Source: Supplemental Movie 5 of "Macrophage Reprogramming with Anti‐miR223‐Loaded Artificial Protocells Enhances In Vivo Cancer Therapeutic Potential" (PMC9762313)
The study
The authors make artificial protocells, small particles about 2 µm across with a cross-linked protein-polymer membrane, and test them as carriers of anti-microRNA cargo to immune cells in zebrafish and in human cell culture.

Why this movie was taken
It belongs to the pilot work with protocells carrying no anti-microRNA, injected into the circulation. The fish is a living, anaesthetised Tg(mpeg1:mCherry) larva, 2 days post-fertilization, filmed by confocal microscopy from 0.5 h after systemic injection. Macrophages (or monocytes still in vessels) are red (mCherry); protocells are green (FITC). The opening frame also has a grey transmitted-light image of the tissue; the last frame shows only the fluorescence. Any white arrows are the authors' annotations. The printed clock is in minutes, from 0.000 in the first frame to 77.850 in the last. Scale and frame interval are not stated. A companion movie, matched for protocell concentration, imaging area, start time and duration, shows neutrophils.

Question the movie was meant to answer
How do macrophages and circulating protocells behave towards each other over this period?

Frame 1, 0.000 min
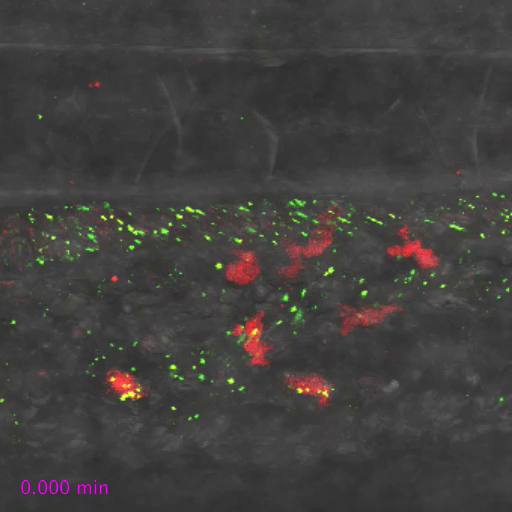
This is probably the larval tail: the notochord's large vacuolated cells span the upper part, with the caudal artery beneath and the venous plexus and blood-forming caudal tissue further ventrally. In other zebrafish work, blood runs tailward in the artery and returns through the plexus, where slower flow lets resident macrophages sample the blood. Scavenger endothelial cells there also clear particles. Macrophages recognise foreign surfaces, extend protrusions and internalise particles into phagosomes. The experiment asks whether they do this to empty protocells, and how that changes the macrophages.

Half an hour after injection, many protocells are still free. Beneath the notochord they form short, parallel streaks, as expected if blood carries them along during the scan. More ventrally they are compact dots and small clusters, probably slowed or stuck to vessel walls or held by endothelium.

Clearance seems to have begun, unevenly. Of about seven macrophages, three ventral ones carry protocells, two with several clustered toward one end; the rounded and branched cells nearer the artery have few or none. The cells' irregular outlines suggest active, motile macrophages. Overlap cannot yet separate engulfed from surface-bound or overlying protocells, especially since some free protocells also give signal in the mCherry channel.

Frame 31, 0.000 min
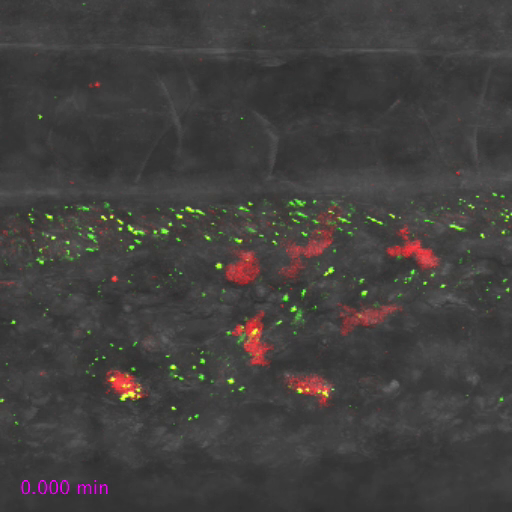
The macrophages and protocells have not had time to do anything: the clock still reads 0.000 min, and every macrophage outline, protocell cluster and streak beneath the notochord is where it was. This is the opening image held on screen. Protocells carried by blood would not reappear at the same points in successive scans, so the unchanged streaks are no evidence that they have stuck or that flow has stopped. Likewise, the still macrophages are no evidence of inactivity, and my earlier suggestion that they are motile rests on shape alone.

The starting state therefore stands: three ventral macrophages associated with protocells, the others with few or none, and many protocells outside macrophages. Once time advances, protocells that travel with a moving macrophage would support attachment or uptake over chance overlap, while those that stay put as macrophages pass are probably held by the vessel wall or endothelium.

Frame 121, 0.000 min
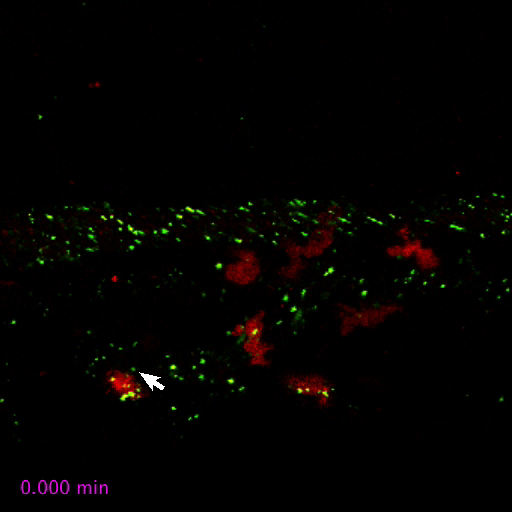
No biological time has passed: the clock still reads 0.000 min, and the macrophages and protocells hold the same positions. Only the display has changed, with the transmitted-light image removed. The macrophages' dimmer mCherry signal therefore does not mean reporter loss or cell damage.

The authors' arrow points at one particle: a single faint protocell just outside the dorsal edge of the most heavily associated macrophage, the ventral one with protocells clustered toward its other end. That cell has probably begun phagocytosis already. In other work, macrophages gather internalised particles into phagosomes, which could produce such a cluster, but protocells bound to its surface would look similar here.

The separate protocell is the better test once time advances. If flow is carrying it, it should be gone in the next scan; if the vessel wall or an unseen process holds it, it should stay. A macrophage that captures it should send membrane around it, close over it and then carry it along with the cell body.

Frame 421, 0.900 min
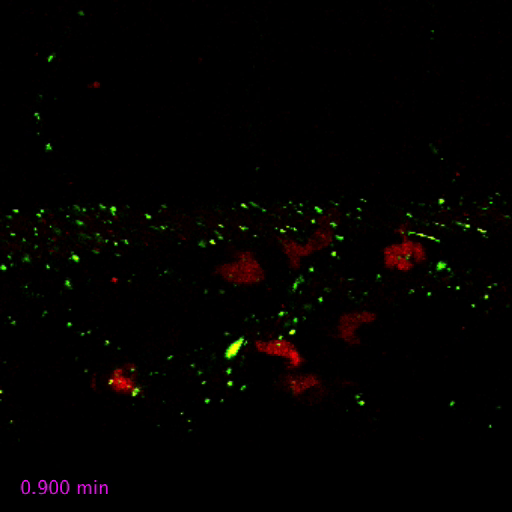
The arrowed ventral macrophage captures the protocell beside it by building a phagocytic cup. The protocell holds still at the cell's dorsal edge while others stream by, so it was already tethered. By 0.450 min a thin curved process arches over it, by 0.600 min the process curls down, and by 0.750 min mCherry surrounds it completely, about 0.3 min after the arm first appears. At 0.900 min the ring has tightened onto it. In other work, actin polymerisation drives membrane around a particle like a closing zipper (PMC2991294); the shape here fits that, though actin is not labelled.

The same cell puts out a thin crescent on its opposite side at 0.900 min, while keeping its older protocells.

Contact elsewhere does not always become retention. The central macrophage withdraws its upright arm and shifts sideways, and protocell signal on it appears and vanishes, so my count of three protocell-carrying cells was too generous. On the rounded central macrophage just below the artery, a protocell lingers at the edge, is overlapped, then disappears, whether engulfed, out of focus or washed away. Flow keeps supplying protocells, including along an intersegmental vessel.

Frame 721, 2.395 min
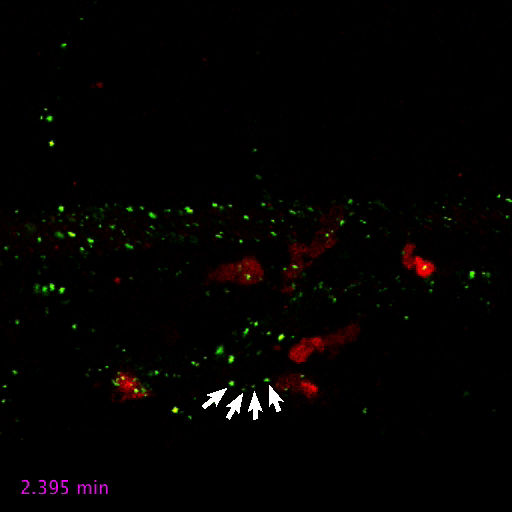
The arrowed ventral macrophage draws in the protocell it has just enclosed. The encircling membrane collapses onto the particle by 1.050 min, and the particle then moves inward to lie within the cell outline by about 1.500 min and stays there. Sequential arching, closure and inward transport make phagocytosis the best reading. On its opposite side the cell spreads a broad ruffle, widest at 1.350–1.650 min and withdrawn by about 1.800 min, without an obvious catch. The older protocells also persist, now as more numerous dots, perhaps in separate phagosomes.

Nearby, capture is less advanced. Protocells at the lower central macrophage's edges mostly go, but three of the newly arrowed row beyond it have kept their places since at least 1.200 min. Flow cannot explain that; the vessel wall or an unseen process must hold them.

Just above it, two macrophages reach toward each other and touch or overlap. The branched macrophage farther along below the artery compacts into a brighter two-lobed cell with a protocell over one lobe, possibly captured; brightening may be compaction or refocusing. The elongated body beside the central macrophage is gone by 1.050 min, so it was probably passing in flow.

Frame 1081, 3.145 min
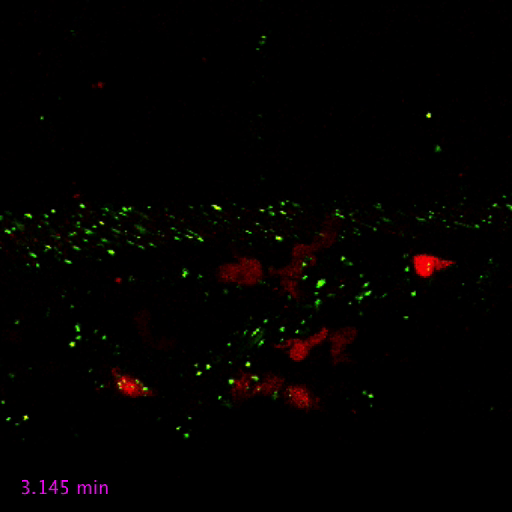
The lower central macrophage now reaches out to the arrowed protocells instead of waiting for flow to bring them, and starts to take in several at once. By 2.545 min a thin process runs along the row, by 2.845 min it swells beside the outermost protocell, and by 3.145 min it is a broad, dim, lobed extension. The outermost protocell has not moved since before the reach began and now sits against the leading edge; the two faint middle ones have been overtaken, with mCherry on nearly all sides of one. These particles were held, probably by endothelium or by a process too thin to see, so "simply passing" no longer fits. One extension covering several particles explains how a macrophage could take up more than one protocell in a single reach. Actin-driven spreading probably powers it, although the dim part could be a second macrophage alongside.

The bright macrophage below the artery draws in its second lobe, rounds up and extends a pointed process on the opposite side, with protocell signal over its body. The two touching macrophages have parted, so their contact was brief. The loaded ventral macrophage keeps its own protocells.

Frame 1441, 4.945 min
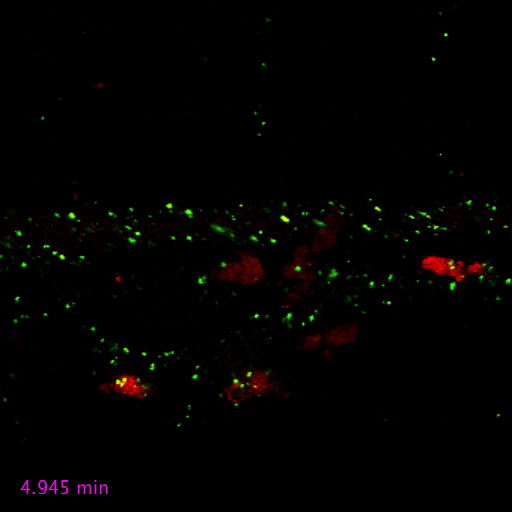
The lower central macrophage follows its reach with its whole body and keeps the protocells it reached. Its rounded, brighter part closes on the broad extension and merges with it by about 4.2 min, leaving one compact cell and a thin process behind. This favours one cell pulling itself forward, probably by actomyosin contraction, over my second-macrophage alternative. The outermost arrowed protocell leaves its long-held place and shifts toward the cell at 3.3–3.6 min, then stays at the leading end beside several others, while the middle ones remain within the mCherry outline. Capture of several protocells is now the best reading; the leading-edge ones may still be on the surface.

The leading end also forms a large rim around an mCherry-poor space, clear at 4.645–4.945 min and several protocells wide. It is probably a ruffle closing over fluid, as in macropinocytosis, or a wide cup.

The macrophage below the artery extends in the direction its pointed process took. Its protocells disappear, then a new group appears over the advancing part and thins out, so I was too quick to call its earlier overlap likely capture. The loaded ventral macrophage keeps its protocells. The neighbouring pair touch again, then round up and dim.

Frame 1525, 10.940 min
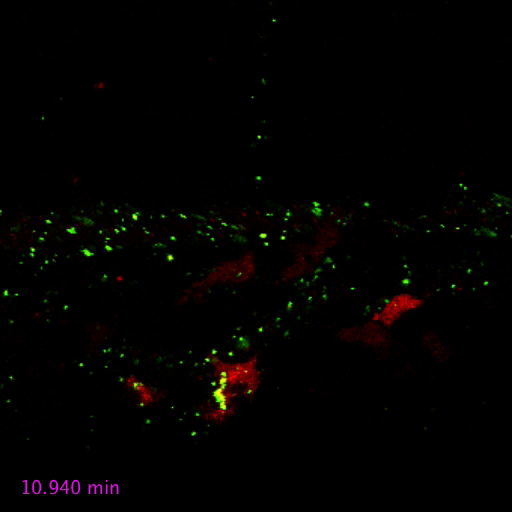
The lower central macrophage keeps adding to its load. The protocells at its leading end occupy about twice the area by 8.690 min that they did at 5.245 min, and nearly four times by the end, when they form a dense, branching chain along one flank while the cell spreads and brightens. A load that grows and stays favours retention over passing traffic. Repeated capture from flow is likely, although a ready-made aggregate could have lodged there, and the recording skips from 5.245 to 7.940 min. Its position along one side fits either surface binding or phagosomes gathering; protocell signal in the mCherry channel makes overlap alone poor proof of uptake.

The previously loaded ventral macrophage narrows and shows only a few protocells, so its lasting load may have been released, or left focus.

The bright macrophage below the artery reverses. It moves onward in its earlier direction, rounds up at 7.940–8.690 min, then crawls back and ventrally, traceable at every step to 10.940 min. It carries little protocell signal despite continued supply, so capture remains uneven and searching cells can turn without a catch.

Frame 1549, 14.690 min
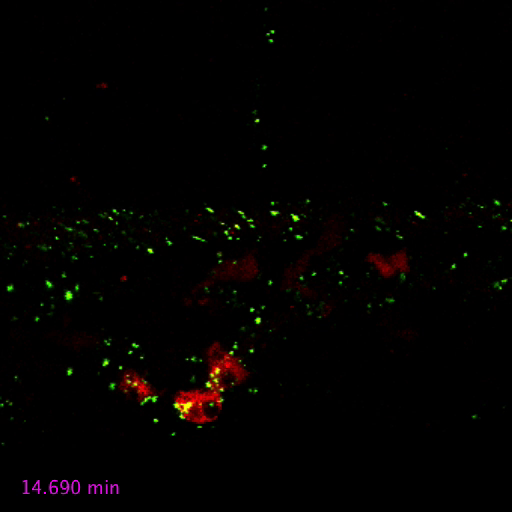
The accumulating macrophage now looks like two cells sharing a protocell-rich contact, so my single spreading cell was probably wrong. The lower part rounds into a distinct body by 11.690 min, and the two then reshape independently while staying in contact. The dense chain shortens and breaks up: a smaller group remains at the contact and on the upper cell's flank, while another appears on the lower cell's far side by 13.190 min and stays. Transport of captured protocells or fresh capture could explain this. The new cluster lies within the mCherry outline, favouring uptake without proving it.

The lower macrophage also shows rounded spaces lacking mCherry, one persisting from 11.690 min and a second visible later. They are much larger than single protocells and are probably vacuoles; engulfed cell material is possible.

The ventral macrophage has several protocells again, weakening my suggestion of lasting release. The bright macrophage below the artery rounds, then migrates toward the artery, retaining few protocells despite continued flow.

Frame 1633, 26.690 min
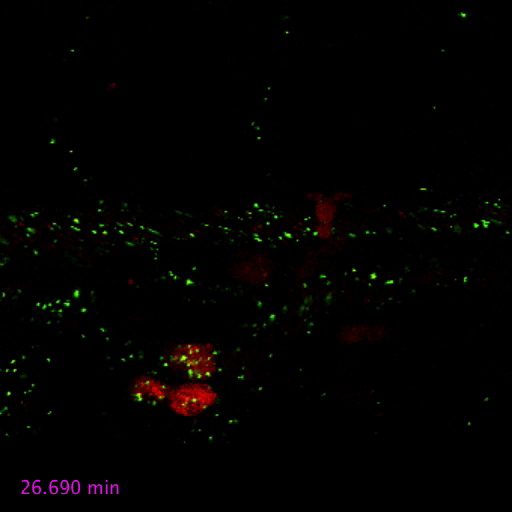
The upper of the two touching macrophages ends up with most of the protocells at their contact. The cluster condenses between the cells, stretches into a short chain by 20.690 min, then shifts onto the upper cell. That cell rounds, separates and moves sideways with about a dozen protocells scattered over its body. Protocells that travel with a cell are held by it, as my earlier test required, and their dispersal suggests separate phagosomes, though surface binding is not excluded.

The lower macrophage loses most of its far-side cluster by 18.440 min, so I overread that as favouring uptake. Its large spaces are no longer clear at the end; vacuoles may have shrunk or left focus.

The macrophage below the artery apparently reaches artery level by 20.690 min, having passed beside protocells. It then stays and spreads two arms along the notochord side. It accumulates almost none despite the streaks around it, perhaps because it lies outside the vessel wall or because fast flow limits capture.

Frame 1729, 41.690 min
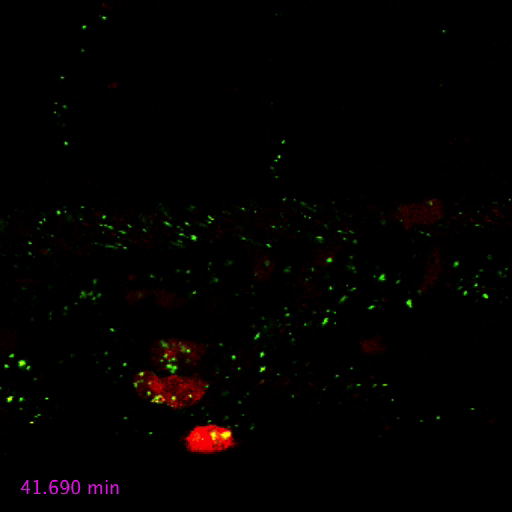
The loaded macrophages are now holding protocells rather than just sampling them. The upper ventral macrophage stays almost in place for 15 minutes and keeps its load, which gathers from across its body toward the side facing its neighbours. This strengthens the case for retention; phagosome transport could explain the gathering, though some of the protocells may lie in the gap between cells. The two lower macrophages close up until their boundary is hard to see, probably pressed together rather than fused, and both carry scattered protocells.

At 41.690 min a very bright, compact macrophage lies just ventral to them, with protocell signal already in large lumps at one end. It was absent at 40.940 min, and it sits too far inside the field to have crawled there through the imaged plane in 0.75 min. It was therefore loaded elsewhere and probably arrived by flow or rose into the plane of focus. The lumps fit crowded phagosomes or an aggregate.

I said the artery-level macrophage stays, but it was only pausing: it draws in its arms and crawls along the artery, still capturing almost nothing as protocells stream past.

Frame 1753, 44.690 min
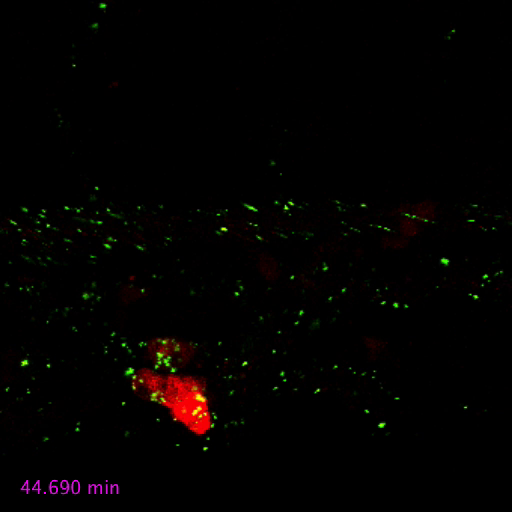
The very bright macrophage crawls into the loaded group and brings its protocells along, further strong evidence that a macrophage holds what it captures. It pushes a lobe toward the lower pair by 42.440 min, touches them by 43.190 min, stretches into a column, then draws up its rear and ends pressed against or over the nearer cell. This sequence fits actin-driven protrusion followed by actomyosin contraction, so crawling explains this approach better than drift in flow.

Its large protocell lumps open into a dozen or so separate dots that stay within the cell as it deforms. One rigid aggregate is therefore unlikely; multiple phagosomes are more plausible, and a transient space lacking mCherry beside some dots could be a vacuole. Surface binding of some dots remains possible.

The neighbours keep their own loads, with no clear transfer between cells. What attracts the newcomer is unknown. The artery-level macrophage dims and changes shape, still without a lasting load, while streaks persist there.

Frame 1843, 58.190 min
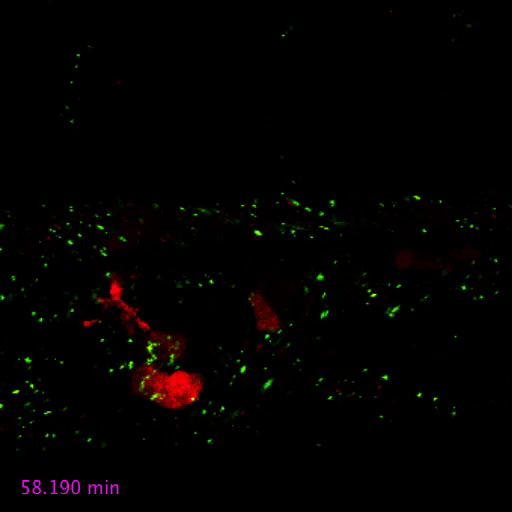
The loaded macrophages have settled into a stationary cluster, but lasting capture is less uniform than it seemed. The upper and nearer lower cells keep protocells for more than 13 minutes, mostly along their facing sides, while those beyond the cluster keep changing position in the flow. The very bright newcomer rounds up as its dots fade: about a dozen fall to seven by 45.440 min and three by 51.440 min. I therefore leaned too heavily on it as evidence of lasting retention. The first drop, within 0.75 min and during rounding, suits dots moving out of focus or being released; acidification dims FITC but takes about 3 to 30 min in other cells (PMC2699028), so acid or degradation would better fit the slower later loss.

A thin, branched macrophage appears as a fragment by about 55 min, then reaches the loaded upper cell's edge by 58.190 min with no clear load. It is probably crawling in or extending processes into focus; recruitment by its neighbours is only a guess.

Below the artery two spindle-shaped macrophages are visible at once near 55 min, almost empty. One of them moves ventrally and becomes wedge-shaped by 58.190 min.

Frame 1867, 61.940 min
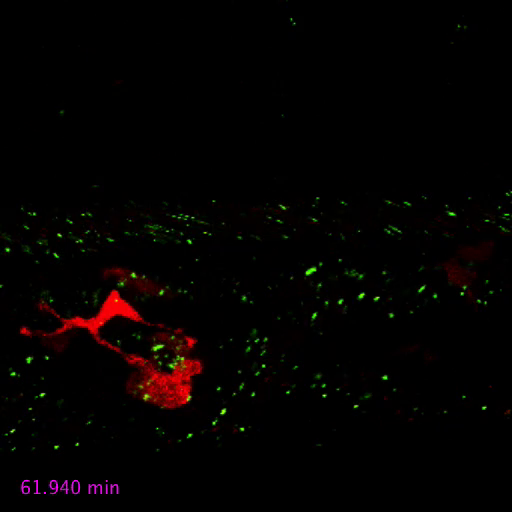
The branched macrophage joins the loaded cluster by reaching, not crawling: its body stays nearly in place and broadens while its arms lengthen. One arm runs along the artery side of the loaded upper cell by 60.440 min; another arrives at the lower pair by 61.190 min. Meanwhile the lower bright macrophage pushes a lobe up the other side, so the upper cell ends almost ringed by neighbours. My "stationary cluster" therefore described its position, not its activity.

Actin-driven protrusion probably powers these arms, though some may also be entering focus. Their purpose is unclear: they may be probing held protocells or the loaded cell itself. The protocells rearrange but stay on the upper cell and at its contact below, with no clear transfer; the branched cell carries at most a dot or two.

The wedge-shaped macrophage becomes a spindle, rounds up and moves toward the branched cell, supporting one shape-changing cell. Protocells overlap it at 60.440 min but mostly clear by 61.190 min, so contact again falls short of lasting capture.

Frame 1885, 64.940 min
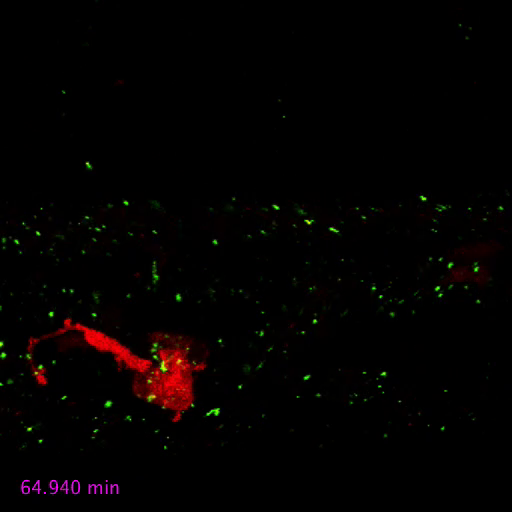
The branched macrophage now commits to one arm and crawls along it. Its arm beside the loaded upper cell shortens by 62.690 min and is gone by 63.440 min, while the arm touching the lower pair thickens as the body moves into it. By 64.940 min it is a spindle pressed against the cluster, trailing a thin curved process, so "reaching, not crawling" described only the first step. Competing protrusions, with actomyosin contraction pulling the body toward the winner, probably explain this. Its trailing tip meets protocells at 64.190 min but keeps few or none.

The lower bright macrophage advances over the upper cell's protocell-rich face and pushes out a small ventral process. Fewer protocells are distinct there at the end, some overlying the bright cell; transfer, masking and rearrangement all remain possible.

Near the artery, the dim macrophage rounds and fades, but protocells linger at its edge, ending as a short row. They may be attached to a cell leaving focus or to the vessel wall.

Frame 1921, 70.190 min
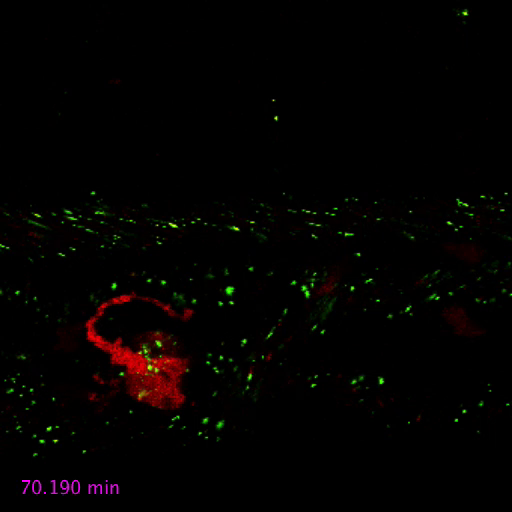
The branched macrophage anchors its body against the loaded cluster and turns its free end back into a searching arm. Its trailing process retracts to a forked stump by 66.440 min; the fork opens into two branches by 67.190 min, and only the one toward the artery survives. By 69.440 min that branch arches over the loaded upper cell without clearly touching it, then thickens. "Commits to one arm" was therefore too strong. Renewed actin-driven growth at the former rear probably explains this. The retracting tip brings no protocells with it, and the new arm holds none, so probing still outpaces capture.

The protocells at the cluster's shared contact loosen from a compact clump into separate dots but stay there, supporting retention while leaving their owner uncertain. The lower macrophage's side processes come and go.

Near the artery, the lingering protocell row disperses, so lasting attachment looks unlikely. Long streaks in the ventral vessels and artery show protocells still circulating about 100 minutes after injection, so clearance is incomplete.

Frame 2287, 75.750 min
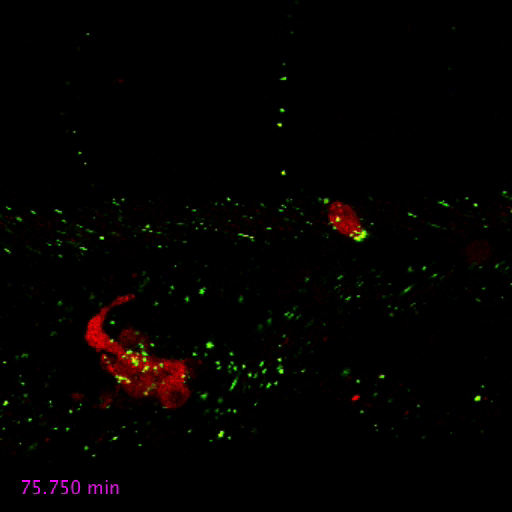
A loaded macrophage carries its protocells up to artery level, where the earlier macrophage stayed almost empty, and begins reaching for another. It comes into view just ventral to the artery at 70.940 min with a dense protocell clump already at one end, so it loaded elsewhere. From about 73.190 min it stretches toward the notochord side and reaches artery level by 73.940 min, the clump trailing at its rear; cargo that moves with a crawling cell is held. Once there it is adherent, shifting only slightly while streaks change around it.

The newly arrowed protocell beyond its opposite edge also stays put, so it is tethered rather than flowing. The cell's edge points toward it at 75.450 min, touches it or nearly so at 75.600 min and ends close by. This fits a reach toward a held particle; uptake is not yet shown.

In the ventral cluster, the branched macrophage withdraws most of its arching arm while its base thickens, so this search also ends without capture. More protocells are distinct along the shared contact and over the lower macrophage, by redistribution or new capture. A rounded mCherry-poor space, probably a vacuole, is visible in the lower cell again.

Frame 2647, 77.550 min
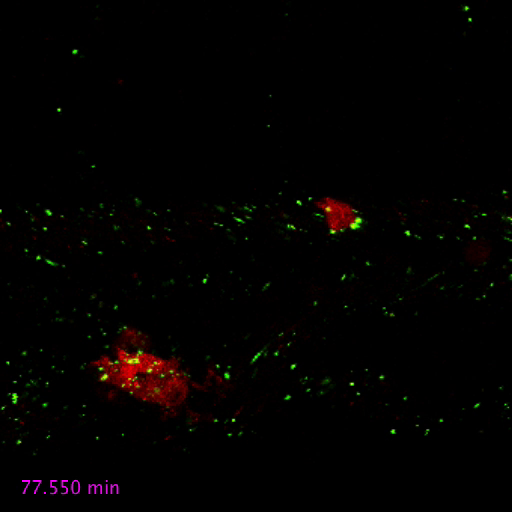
The artery-level macrophage captures the arrowed protocell. The particle keeps its position until about 76.650 min while free ones stream past. The cell probes toward it with a curved edge at 76.200 min, its tip reaches it by 76.650 min, and by 76.950 min mCherry surrounds it. It then moves inward with the cell as the edge draws out into a wedge. Position and timing link the enclosed dot to the arrowed particle, so this is uptake rather than chance overlap. The study's companion three-dimensional reconstruction matches this event in cell shape, neighbouring particles and timing, and its rotation ends with the protocell inside the macrophage. From first probing to enclosure takes about 1.5 min. The ventral clump stays attached throughout.

In the ventral cluster, the branched macrophage gives up its search and pulls itself in. Its arching arm shortens by 76.350 min and is a stub by 76.650 min; the body then slides onto the others, leaving no separate arm by 77.550 min. Rear retraction by actomyosin probably drives this, so the "anchored" body was only pausing. It overlies the shared contact, where protocells persist, making their owner harder to assign. Dim, thin processes appear beyond the opposite end from 76.950 min.

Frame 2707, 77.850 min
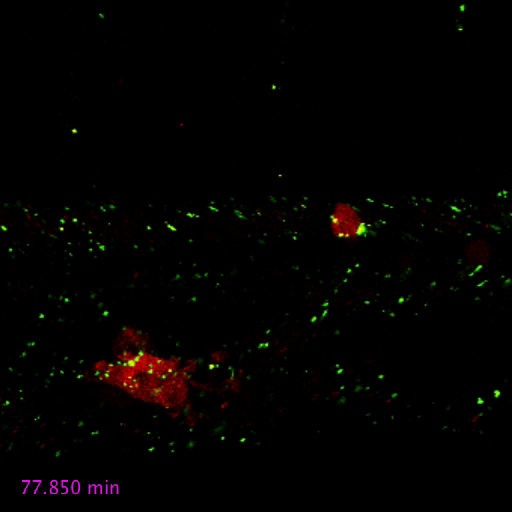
The artery-level macrophage withdraws its pointed edge and rounds into a compact oval within 0.3 min, and the protocell it has just enclosed comes with it. That dot moves inward step by step with the retreating edge, while the clump and the dots on the ventral margin shift with the body as free protocells stream past. Carriage after enclosure completes the capture sequence; only the older clump could still be partly on the surface. Actomyosin contraction probably pulls the edge in.

The ventral cluster holds its place and keeps protocells along the shared contact; thin processes persist beyond its far end, still without clear capture.

Protocells line an oblique path between artery and ventral plexus, probably a connecting vessel, and free ones are about as numerous as at the start, so many still circulate about 108 minutes after injection. Across the movie, macrophages find held protocells, enclose them with a cup or a spreading extension and carry them inward, and some accumulate many. Other contacts are brief and other cells stay almost empty, so capture is efficient in some cells and uneven between them.

